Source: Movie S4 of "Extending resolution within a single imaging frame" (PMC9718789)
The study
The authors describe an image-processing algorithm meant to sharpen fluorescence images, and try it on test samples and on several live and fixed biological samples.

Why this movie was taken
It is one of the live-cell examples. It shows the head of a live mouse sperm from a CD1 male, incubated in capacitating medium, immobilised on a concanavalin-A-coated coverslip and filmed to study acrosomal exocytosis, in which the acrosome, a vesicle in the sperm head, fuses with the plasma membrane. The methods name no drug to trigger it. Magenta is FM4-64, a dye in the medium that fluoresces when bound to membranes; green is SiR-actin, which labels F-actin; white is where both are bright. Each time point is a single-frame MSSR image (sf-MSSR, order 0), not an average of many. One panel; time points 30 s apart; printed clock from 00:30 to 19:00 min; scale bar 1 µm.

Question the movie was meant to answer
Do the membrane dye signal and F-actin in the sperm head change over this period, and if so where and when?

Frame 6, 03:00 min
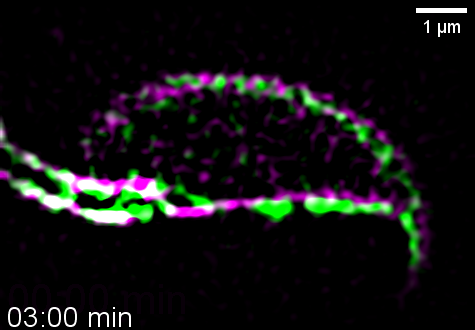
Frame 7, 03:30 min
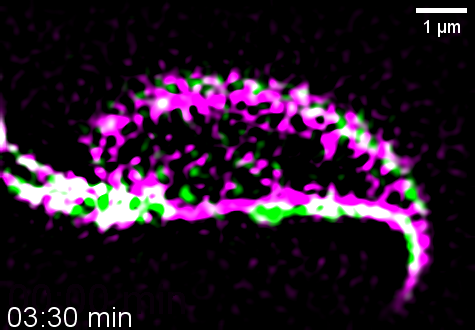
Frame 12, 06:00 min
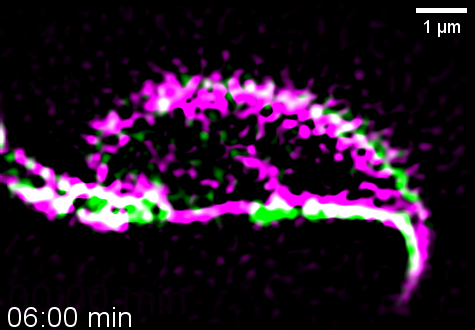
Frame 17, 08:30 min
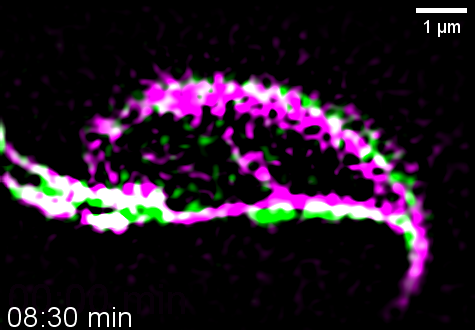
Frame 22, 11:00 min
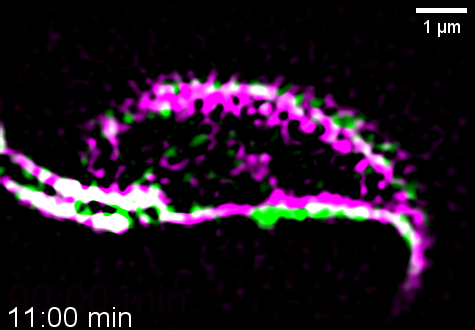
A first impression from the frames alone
Dorsal F-actin persists through dye entry, strengthens after it, and is lost only minutes later. Seen: SiR-actin fragments remain along the dorsal edge at 03:30, are prominent at about 05:00-08:30, and become sparse by about 16:00 while FM4-64 is retained. The notes report the same order in the 100-frame averages. Known: current models have cortical actin dispersing before fusion. Inference: in this cell, fusion either needed only local clearing below resolution, or actin was reinforced after opening and then dismantled, perhaps as the fused membrane vesiculated. Part of the rise could be FM4-64 bleed-through into the SiR channel, since it coincides with the dye step, but bleed-through cannot produce the later loss while the dye stays high.

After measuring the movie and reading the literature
Sperm-head actin signal outlasts membrane opening, then fades
In one filmed mouse sperm, the actin signal over the acrosome was still there when membrane dye flooded the head, continued a rise that had begun earlier, and fell by about half over the following ten minutes.

This is one sperm and one event. Single-dye controls, a content marker and further cells are missing and cannot be supplied from these files, so cause and generality are untested.

Reviews say that the actin over the acrosome disperses before the acrosome fuses (PMC10707520). The first reader saw the dorsal SiR-actin signal survive FM4-64 entry, grow, then fade. That order is real in this cell. In 100-frame averages the dorsal signal is 46 just before the main dye step (03:00), 60 at it, about 90 between 06:00 and 09:30 and 45 by 16:00, while FM4-64 rises from 67 to 206 and stays above 208. The single-frame movie and both crop movies agree, but all are the same recording.

Several measurements narrow the reading. The rise began earlier, from 14 to 46 before the step, so dye entry did not start it. At the step the actin ridge became lower and broader, then recovered, but the head moved and fine detail was lost in the neck as well, so local clearing cannot be told from movement or focus. The late fall is a halving, and hook and ventral actin fall too.

Dye leakage into the actin channel was bounded: where FM4-64 rose by 154 units deep in the head, green rose by 2.5. Processing and clipping limit this test, but leakage does not explain the dorsal signal. Bleaching was tested in two 3-second bursts. The fall needs about 4-5% loss per burst; a plateau burst showed +4.7 +/- 4.2%, which speaks against it, but the first burst lost 21.5 +/- 7.5%, which speaks for some early bleaching or movement. Bleaching is weakened, not excluded. Better probe access after opening remains a fair rival for part of the rise.

The best account, about 60%, is that a pool of F-actin in this sperm outlasts acrosomal opening and is lost over the following minutes, perhaps with the outer membranes: in the averaged crop a beaded outer membrane separates and the green between layers fades. Reinforcement after fusion is not established.

The paper displays the sequence in Fig. 9b, S33 and S34 and says that F-actin lies between membranes after exocytosis, but neither measures nor remarks on the order. Its authors cite a 2018 live-sperm study which, as I recall, describes actin lost before exocytosis in some regions and after it in others; I could not open it. What remains new is a measured order in a single cell, most likely an instance of a known kind.

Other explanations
1. FM4-64 bleed-through makes the dorsal rise: about 5%; checks against; it cannot make the fall. 
2. Better SiR-actin access after opening, contributing to the rise: about 35%. For: ventral, hook and neck green step up together at 03:30; probe in bath. Against: over 3-fold earlier dorsal rise, over 70 min preloading. 
3. Focus or position change contributes to the step: about 50%. For: 2-4 px jump and loss of fine detail in neck and dorsal band; midpiece magenta also jumps. Against as whole cause: new membrane bands persist. 
4. Bleaching contributes substantially to the fall: about 25%. The fall needs about 4-5% net loss per 100-frame burst; S9 shows +4.7 +/- 4.2% in the plateau (against, about 2 SE). S8 shows -21.5 +/- 7.5% in the first burst (for; magenta there also falls 13.2 +/- 4.4%), yet green then rose. No burst from the falling phase is available. Neck does not fall steadily. 
5. Slow defocus of the head: about 15%; dorsal magenta falls only about 12%, but is clipped. 
6. SiR-actin itself stabilising filaments: untestable here.

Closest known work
Nearest paper opened: PMC9718789 (source), same cell, order displayed but not measured or stated. What is left as new is only the measured order, the earlier start of the rise, and the bleed-through bound, in one cell.
PMC10707520 (opened, passages): review, F-actin dispersed prior to the acrosome reaction; differs from this order.
PMC6747110 (opened, passages): actin disappears during exocytosis.
PMC9142561 (opened, passages): actin primes and then regulates fusion; no such time course in the passages read.
PMC11560130 (opened, passages): same dyes in live CD1 sperm, but midpiece.
PMC3388092 (opened, passages): acinar-cell granules gain an F-actin coat after fusion.
Romarowski et al. 2018 J Cell Sci (source's supplementary ref. 31), NOT opened and not found in PMC (a check fetched an unrelated paper): I recall its abstract saying some head F-actin is lost before exocytosis and some remains or is lost after it. A lead only, but if right the order is already known.

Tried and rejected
Bleed-through as cause: rejected within the limits of processed images. S4 late rebound as actin recovery: rejected, absent in S6. Bleaching: tested with bursts S8 and S9; weakened, not excluded. Neck as bleaching control: clipped, so unclipped pixels used. Transient thinning at 03:30: not claimed, because detail was lost in neck too (neck is partly clipped). Early profile positions not interpreted, registration imperfect in first frames. Replication: none. Romarowski 2018 not located.

